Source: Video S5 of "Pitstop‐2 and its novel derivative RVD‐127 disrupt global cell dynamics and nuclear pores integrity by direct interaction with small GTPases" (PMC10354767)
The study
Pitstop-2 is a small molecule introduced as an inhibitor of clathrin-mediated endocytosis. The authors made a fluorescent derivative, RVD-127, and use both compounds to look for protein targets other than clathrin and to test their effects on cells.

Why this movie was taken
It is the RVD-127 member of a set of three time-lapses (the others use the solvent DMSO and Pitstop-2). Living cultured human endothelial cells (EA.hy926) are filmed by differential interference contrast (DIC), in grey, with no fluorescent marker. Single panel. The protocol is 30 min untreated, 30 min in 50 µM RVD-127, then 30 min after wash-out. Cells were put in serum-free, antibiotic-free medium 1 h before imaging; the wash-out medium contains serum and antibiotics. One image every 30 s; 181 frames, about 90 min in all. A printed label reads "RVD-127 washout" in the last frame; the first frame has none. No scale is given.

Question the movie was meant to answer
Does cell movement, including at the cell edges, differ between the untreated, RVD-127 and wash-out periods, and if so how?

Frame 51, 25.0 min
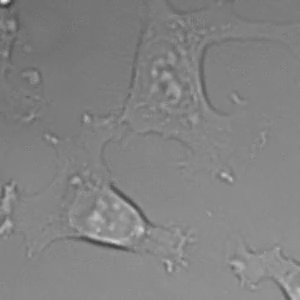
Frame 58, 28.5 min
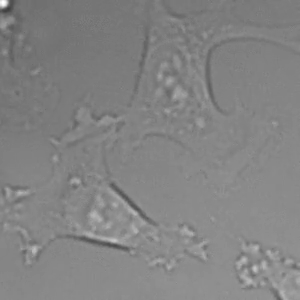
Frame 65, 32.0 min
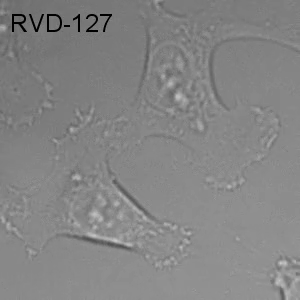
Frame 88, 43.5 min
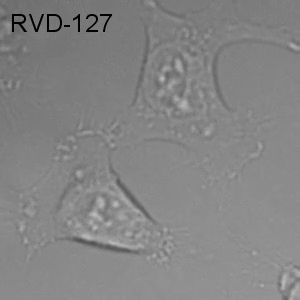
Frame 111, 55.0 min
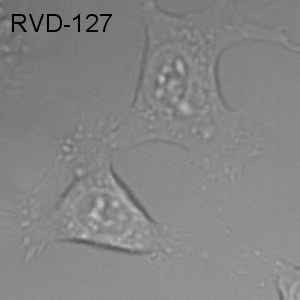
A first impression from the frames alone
Protrusion stops quickly in every visible cell under RVD-127 and restarts within about 1.5 min of wash-out. Seen: ruffling fades within 1-2 min of addition, is nearly absent after about 38 min, and new sheets appear by 61.5 min after half an hour of arrest. Recovery starts faster than the arrest completes, so the actin and adhesion machinery was held in an off state and not destroyed. Slow depletion of recycled membrane or integrins would not predict so early an onset or so prompt a restart. Inference: the drug acts near a fast switch of protrusion, such as a Rho-family GTPase or its membrane localisation, or it reversibly stiffens the membrane. Clathrin block alone fits less well. Serum returns at wash-out, but the notes report no comparable burst in the DMSO film.

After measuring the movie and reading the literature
Drug stills cell edges; rinsing restarts them
RVD-127 quiets the moving edges of human endothelial cells over several minutes and rinsing restarts thin edge sheets within about 1.5 to 6 minutes, a reversible stop that the source paper already reports and attributes to blocking Rac1.

Endothelial cells keep pushing out and folding thin sheets at their edges. Under RVD-127 that movement fades, and after rinsing it returns. The first reader's main point is right, but the title is too strong: restart by 1.5 min is seen in 1 of 3 cells, not every cell.

The stop was measured in 5 of 5 edge regions from 3 of 3 cells. Half the activity goes in 1.5-4 min and 90% in 7.5-12.5 min, with some edge withdrawal. The first wash-out frame is out of focus, so restart was judged only in sharp frames: 61.5 min in the lower cell, 62.5-63 in the neighbour, 64-66.5 in the upper cell. All 3 restart, but overall activity later sinks to about half its starting level, and 2 of 5 regions fall quiet again.

Pitstop-2 gives the same stop and restart in 1 of 1 film; solvent gives neither in 1 of 1. The solvent cell never stopped, so it cannot show whether serum helps a stopped cell restart.

The suggested cause, a fast Rho-family switch, is the paper's own conclusion. The paper plots the reversible stop in 20 cells, including only part-way recovery with RVD-127, and shows Rac1 binding and lost PAK binding. Clathrin is unlikely at these doses. Light-controlled Rac1 acts on a similar time scale. The film itself tests no mechanism: no GTPase activity, clathrin depletion or serum-free wash-out. Stiffening finds no support: cells soften after Pitstop-2, though that was measured with jasplakinolide present.

I looked for something the paper lacks. The cell body also seems to slow. My first tests suggested a near-freeze, but a control went against it: empty background steadies nearly as much, and one region did not reverse. A background-corrected measure still roughly halves in 2 of 2 RVD-127 cells and recovers; in the Pitstop-2 cell one region falls by two-thirds and one by a fifth; the DMSO cell does not fall. The nucleus steadies as well, so reduced shape change is a sufficient explanation. Earlier work already found that Pitstop-2 immobilises membrane proteins.

Verdict: a real, reversible effect with an overstated restart time. Effect and explanation are in the source paper; only finer timing in three cells is added.

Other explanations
1. Broader membrane or cytoplasm arrest, Rac1 one target among several (about 25%). For: cell-body change falls; Pitstop-2 at 20 uM abolishes FRAP recovery of a membrane protein. Against: the cell-body fall may only follow from the cell no longer changing shape; the nucleus steadies too.
2. Direct actin effect (about 15%, may coexist). For: actin protected in DARTS. Against: no polymerisation test found.
3. Membrane or cell stiffening, as the first reader suggests (about 5%). Against: Young's modulus falls after Pitstop-2 (Fig. 4b-d). Limits: measured with jasplakinolide present, Pitstop-2 only, and it is cell rather than membrane stiffness.
4. Energy loss or acidification (about 10%). For: would act on the whole cell; uncouplers block endocytosis mainly by acidification (abstract); a Pitstop-2 pH effect in neurons is cited in a check. Against: ATP and pH never measured here.
5. Clathrin block/integrin recycling (about 5%). Against: uptake barely changed at 50 uM RVD-127 and 7.5 uM Pitstop-2 (Fig. S4 caption; text).
6. Medium change or serum. Does not explain the stop. DMSO wash-out gives no burst, but that is one cell that never stopped, so serum may still help restart.
7. Focus/codec artefact. Real at frame 121 and for weak textures; too small for the edge effect. (Figures overlap, so they do not sum to 100%.)

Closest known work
Nearest: PMC10354767 (source, opened): same arrest, reversal and Rac1 explanation in n = 20 cells. Left as new: only finer timing (half-fall 1.5-4 min, restart 1.5-6 min, partial relapse) from 3 cells. PMC3448704 (opened): Pitstop-2 stops membrane-protein mobility and clathrin-independent uptake; no cell-edge film in the passages read. PMC4021354 (opened): Pitstop-2 acts without its clathrin site; endocytosis only. PMC4029798 (opened): optogenetic Rac1, lamellipodia in 1-4 min, prompt recession; different manipulation. PMC11751257 (opened): same group, Pitstop-2 plus 1,6-hexanediol lowers lung cancer cell motility. PMC3817791 (abstract only): Rac-deficient fibroblasts lack lamellipodia. PMC4899852 (abstract only): uncouplers act by acidification.

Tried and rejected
Area-gain masks leaked into background, worst in DMSO. Activity jump at frames 121-122: defocus/shift. My first cell-body 'freeze' (fine-texture correlation 0.02 to 0.86-0.90; granule persistence 0.28 to 0.70) was withdrawn as a headline: count-matched persistence rises almost as much in empty background. The background-corrected amplitude test supports slowing only. Its 32-38 min value of 0.00 in one region is over-correction by a noisy background, and its fixed-threshold 'big change' column is unusable for DMSO; neither was used.

